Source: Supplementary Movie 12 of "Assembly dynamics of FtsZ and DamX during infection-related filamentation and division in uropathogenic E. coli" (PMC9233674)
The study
The authors infect cultured human bladder epithelial cells with uropathogenic E. coli UTI89, expose them to human urine, collect the bacteria released (a mix of long filaments and short rods), and film them on agarose pads to study growth and the cell division proteins FtsZ and DamX.

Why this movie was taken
It follows the rod-shaped bacteria in the released population. The UTI89 cells carry plasmid pDD7, which makes mEos3.2-DamX (inducer: anhydrotetracycline) alongside the native DamX; the fluorescence reports where DamX is. The two rows are two different infection samples. In each row the left panel appears to be the mEos3.2-DamX fluorescence (greyscale, presumably the green state) and the right panel the matching bright-field view. The printed clock runs from 0 to 60 min over 13 frames, so about 5 min apart. Live imaging of this type was done at 37 °C on LB agarose. Scale bar 4 µm.

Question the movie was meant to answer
Where is mEos3.2-DamX in rod-shaped cells recovered from infection, and how does its distribution relate to what the cells do over time?

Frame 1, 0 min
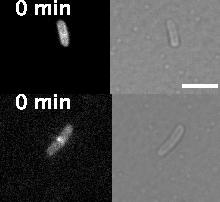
These two rod-shaped UTI89 cells have come through bladder-cell infection and now sit on nutrient agarose, where they can resume growth and division. In *E. coli*, FtsZ assembles a ring at midcell and recruits the enzymes that build the septum. DamX, an inner-membrane protein, joins this machinery in an FtsZ-dependent way; its periplasmic SPOR domain binds the denuded glycan strands exposed when amidases trim septal peptidoglycan (PMC7642682). DamX also matters for infection-related filamentation, and in other work overproducing it made UTI89 filament (PMC4981707). The movie therefore asks whether mEos3.2-DamX in short cells marks active division sites or lies around the envelope, and what each cell then does.

The lower cell, about 4 µm long, already holds DamX at midcell: its overall signal is weak against the background, but a distinct midcell spot is about twice as bright as its envelope, probably part of a division ring. In the upper cell, about 3 µm long, DamX spreads through the whole cell outline, consistent with membrane. A faint line across its middle is only about 1.3 times the flanks, too weak to call a ring. Neither cell shows a clear bright-field constriction, so in the lower cell DamX has probably arrived before deep invagination. Only later frames can show whether that site constricts.

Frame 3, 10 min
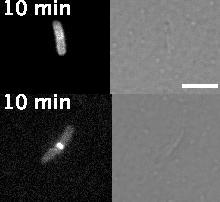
Both cells are growing, and the lower one is also concentrating DamX at its division site. Over 10 min each lengthens by a quarter to a third, the upper from just under 3 to about 3.6 µm and the lower from about 4 to 5 µm, roughly the exponential rate expected of *E. coli* in rich medium, so they have resumed vigorous wall synthesis after infection.

In the lower cell, midcell DamX brightens by 5 min into a short band across the width, then becomes a compact, intense spot. From 0 to 5 min the excess at midcell at least doubles while the envelope dims by about a sixth and the cell's total signal hardly changes. That favours redistribution of existing DamX, probably by diffusion in the membrane and capture at midcell, over a burst of new protein. What captures it is not shown. In other work DamX's SPOR domain forms rings even before constriction, perhaps on denuded glycan or on glycan-strand ends made during preseptal wall synthesis (PMC7642682). The compact shape could mean the ring is starting to close, but bright field is out of focus and cannot confirm constriction.

The upper cell's DamX remains spread along its envelope. A slight central brightening shifts place between frames, so no settled ring has formed.

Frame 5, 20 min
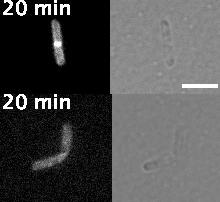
The lower cell has finished, or nearly finished, dividing and has lost DamX from its septum, while the upper cell is only now assembling its DamX ring. In the lower cell the midcell DamX focus shrinks by 15 min, as a narrow waist becomes visible in bright field, and is gone as a distinct focus by 20 min. This fits a ring closing to a point: once amidases and other hydrolases clear the septal denuded glycan, DamX probably loses its binding sites and diffuses back into the daughter membranes. Envelope brightness holds and the total signal keeps rising with growth while the focus disappears, which argues against simple bleaching. The two halves now meet at a marked angle, as expected when daughters joined only at their new poles hinge as they elongate; full separation is not resolved.

In the upper cell a bright band across the full width of midcell appears between 10 and 15 min and persists as the cell grows to about 5 µm. As the band forms the rest of the envelope dims by about a sixth, consistent with membrane DamX being drawn to the site, although growth also dilutes it. No clear constriction is visible yet, and this cell's bright-field image is poorly focused.

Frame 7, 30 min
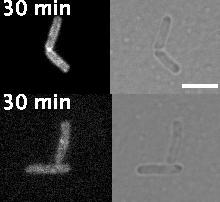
The upper cell is now closing its septum, while the lower pair has completed division. In the upper cell the band that spanned the cell at 20 min shrinks to little more than half its area by 25 min, and remains a compact, bright focus at 30 min. Over the same period the cell kinks there and bright field resolves two daughters about 3.5 to 4.5 µm long. This repeats the lower cell's sequence. DamX probably follows the shrinking zone of denuded septal glycan as new poles form. Its persistence at the hinge suggests that septal processing is not quite over, so hinging can begin before DamX has left. The daughters' envelopes do not brighten, so any return of DamX to them is too small to see here.

The lower daughters, still meeting at their ends at 25 min, have shifted so that one's new pole abuts the other's flank. That geometry supports full separation, probably with growth pushing them past each other. Each has lengthened to about 5 µm with DamX mostly along the envelope. The upright daughter now has a small spot near its middle, about 1.7 times its envelope and standing out from the speckle, which may be the start of a new ring; its sister has none.

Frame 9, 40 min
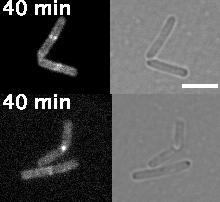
DamX is leaving finished septa and appearing at the next division sites, so these rods are cycling rapidly. In the upper pair the old septal focus dims by 35 min and is gone by 40 min, consistent with the new poles being finished. One daughter already has faint spots at its own midcell at 35 min, before the old focus has gone, so one septum's end and the next site's start overlap. By 40 min both daughters, about 4.5 and 5.5 µm long, carry fresh midcell DamX. In one, paired spots lie at opposite edges of the cell, as expected of a ring seen side-on, while in the other the signal is patchier. Neither is visibly constricted.

In the lower pair, the upright daughter gains an intense DamX band by 35 min, when it is already slightly kinked. By 40 min the band has shrunk to a focus between two angled halves, so the septum is probably nearly closed. The weak spot at 30 min was probably this ring's beginning. Its sister, nearly the same length at 35 min and about 6.5 µm long at 40 min, shows only weak midcell enrichment and no constriction: sisters differ in division timing despite similar growth.

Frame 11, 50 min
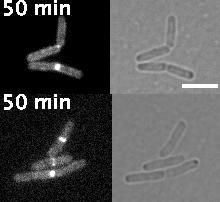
Both lineages are now in a second wave of division, and DamX passes through the same sequence at every site: band, compact focus, release. In the upper pair, one daughter's edge spots become an intense midcell mass by 45 min. By 50 min only a faint focus is left where its halves meet at an angle, so its septum is nearly finished about 10 min after the ring was clear. Its sister runs roughly 5 min behind, with a band at 45 min and then a bright focus at a visible constriction.

In the lower lineage, the kinked daughter has lost its septal DamX by 45 min, about 25 min after the previous release, and its two offspring have come apart. One of them already has a diffuse midcell patch, nearly twice its envelope, in that same frame; by 50 min both, a little under 5 µm long, carry clear midcell DamX. Recruitment to the next site can therefore begin within about 5 min of the last septum closing. The longer sister, now about 8 µm, was delayed rather than blocked: it gains a band, then constricts. These new sites are probably stocked largely from older membrane DamX, because mEos3.2 becomes fluorescent very slowly in *E. coli* (PMC12267110), so protein made minutes earlier would mostly still be dark.

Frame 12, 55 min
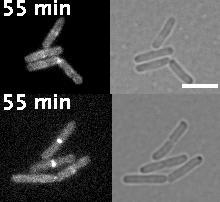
DamX leaves a septum abruptly once it closes, and five division sites now show successive stages of that sequence. In the long lower-lineage cell, the bright focus at its constriction is almost gone 5 min later, and its two halves, each about 5 µm long, meet at an angle. Their envelopes brighten by roughly a fifth to a third, the left one most. Some of this may be septal DamX spreading back into the membrane. Yet the gain exceeds what the visible focus held, and total signal rises by just over a fifth in both samples in these 5 min, so fluorescence from other DamX, newly matured or in better focus, must contribute. A patch midway along the other daughter may be its next site.

Of the two younger cells beside it, one has tightened its DamX band to a point as a waist appears in bright field. In the other, two edge spots have become a strong midcell mass without clear constriction, so DamX again accumulates before visible invagination.

In the upper lineage, one pair has lost its focus and separated, one new pole sliding onto its sister's flank, and each of these rods already has a faint midcell spot. The other pair's focus is fading as its halves hinge, probably with only a remnant of septal glycan left to process.

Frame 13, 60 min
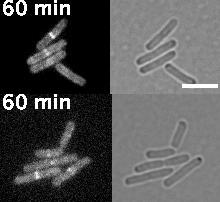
Septa that were closing at 55 min have now released their DamX, and neighbouring cells are loading the next sites. In the lower lineage, the cell with the point-like focus has lost it and become two rods about 3 µm long, hinged at an obtuse angle, one of them with a small spot already near its middle. The cell beside it, which had the strong midcell mass, now shows a clear waist and only a weak remnant. The envelopes of both brighten by 10 to 20% while the two neighbours loading midcell DamX stay level or dim. That fits DamX exchanging between membrane and septum, although both dividing cells gain more signal than the focus lost, so it is not the whole explanation.

The long cell's daughters have slid apart, and both, at about 5 µm, carry DamX at midcell, twice the envelope brightness. In the upper lineage, the last remnant has gone, that pair has separated, and the two rods from the earlier division have a midcell band or spot.

Across the hour, one cell became four in one sample and five, nearly six, in the other. Total cell length grew about sixfold and total mEos3.2-DamX signal about fivefold, so the fusion was nearly replenished as cells grew. Neither lineage filamented, so this DamX level is compatible with division, and its midcell enrichment tracks active septation.

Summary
Rod-shaped UTI89 released from infection grow and divide quickly on nutrient agarose. DamX, an inner-membrane protein whose SPOR domain is known to bind denuded septal glycan, gathers at each division site and leaves as each septum finishes.

At 0 min the lower cell already has a midcell focus, while the upper cell's DamX lies almost entirely around its outline. The lower focus is compact by 10 min and gone by 20 min, when the daughters hinge. The upper band appears at 15 min, shrinks to a compact focus by 25-30 min and is gone by 40 min, as that septum closes.

New midcell sites load from about 30-35 min and repeat the sequence on staggered schedules. By 60 min the upper cell has become four rods, and the lower cell five, one of them deeply constricted. Total cell length rises about sixfold in each sample, a doubling time near 23 min, and total DamX signal rises about fivefold.

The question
In these rods, mEos3.2-DamX lies along the whole envelope and also concentrates at midcell division sites. Midcell DamX appears before a constriction is visible, becomes a compact focus as the cell constricts, and disappears around daughter separation. The 20, 40, 50 and 60 min frames show this best, and neither lineage filaments.

The movie answers clearly where DamX is and when it appears and disappears in these two lineages. It answers only partly how DamX relates to division: native DamX is also present, FtsZ is not shown, and nothing is perturbed. It therefore cannot show that DamX drives constriction, or why other released cells filament. Nor can it show where released DamX goes: some envelopes brighten afterwards, others stay level or dim.

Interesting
Lower-lineage sisters divide out of step: at 35 min both are nearly 6 µm long, yet one has an intense DamX band and the other none; the second constricts by 50 min at about 8 µm. Division assembly, rather than growth, may set the delay. I am confident of the asynchrony, not its cause. Imaging FtsZ with DamX and a nucleoid marker across many sister pairs would test this.

DamX may occupy septa for less time as cells recover. The first divisions hold it for about 20-25 min or more, later ones for about 10-15 min. Only two first divisions and 5-min sampling make this moderate evidence. Timing many divisions, with uninfected urine-exposed controls, would test it.

Septal DamX may be recycled to the next site, which can load within about 5 min of a septum closing. mEos3.2 becomes fluorescent slowly in *E. coli* (PMC12267110), so visible rings probably draw on older protein. Photoconverting one septum's mEos3.2 and following it would test this directly.

One daughter in the lower lineage keeps the darkest pole in bright field from about 35 to 60 min, a pole formed near 20 min. It could be an aggregate or a tilted pole, and my confidence is low; z-stacks with an aggregate marker such as IbpA would distinguish them.

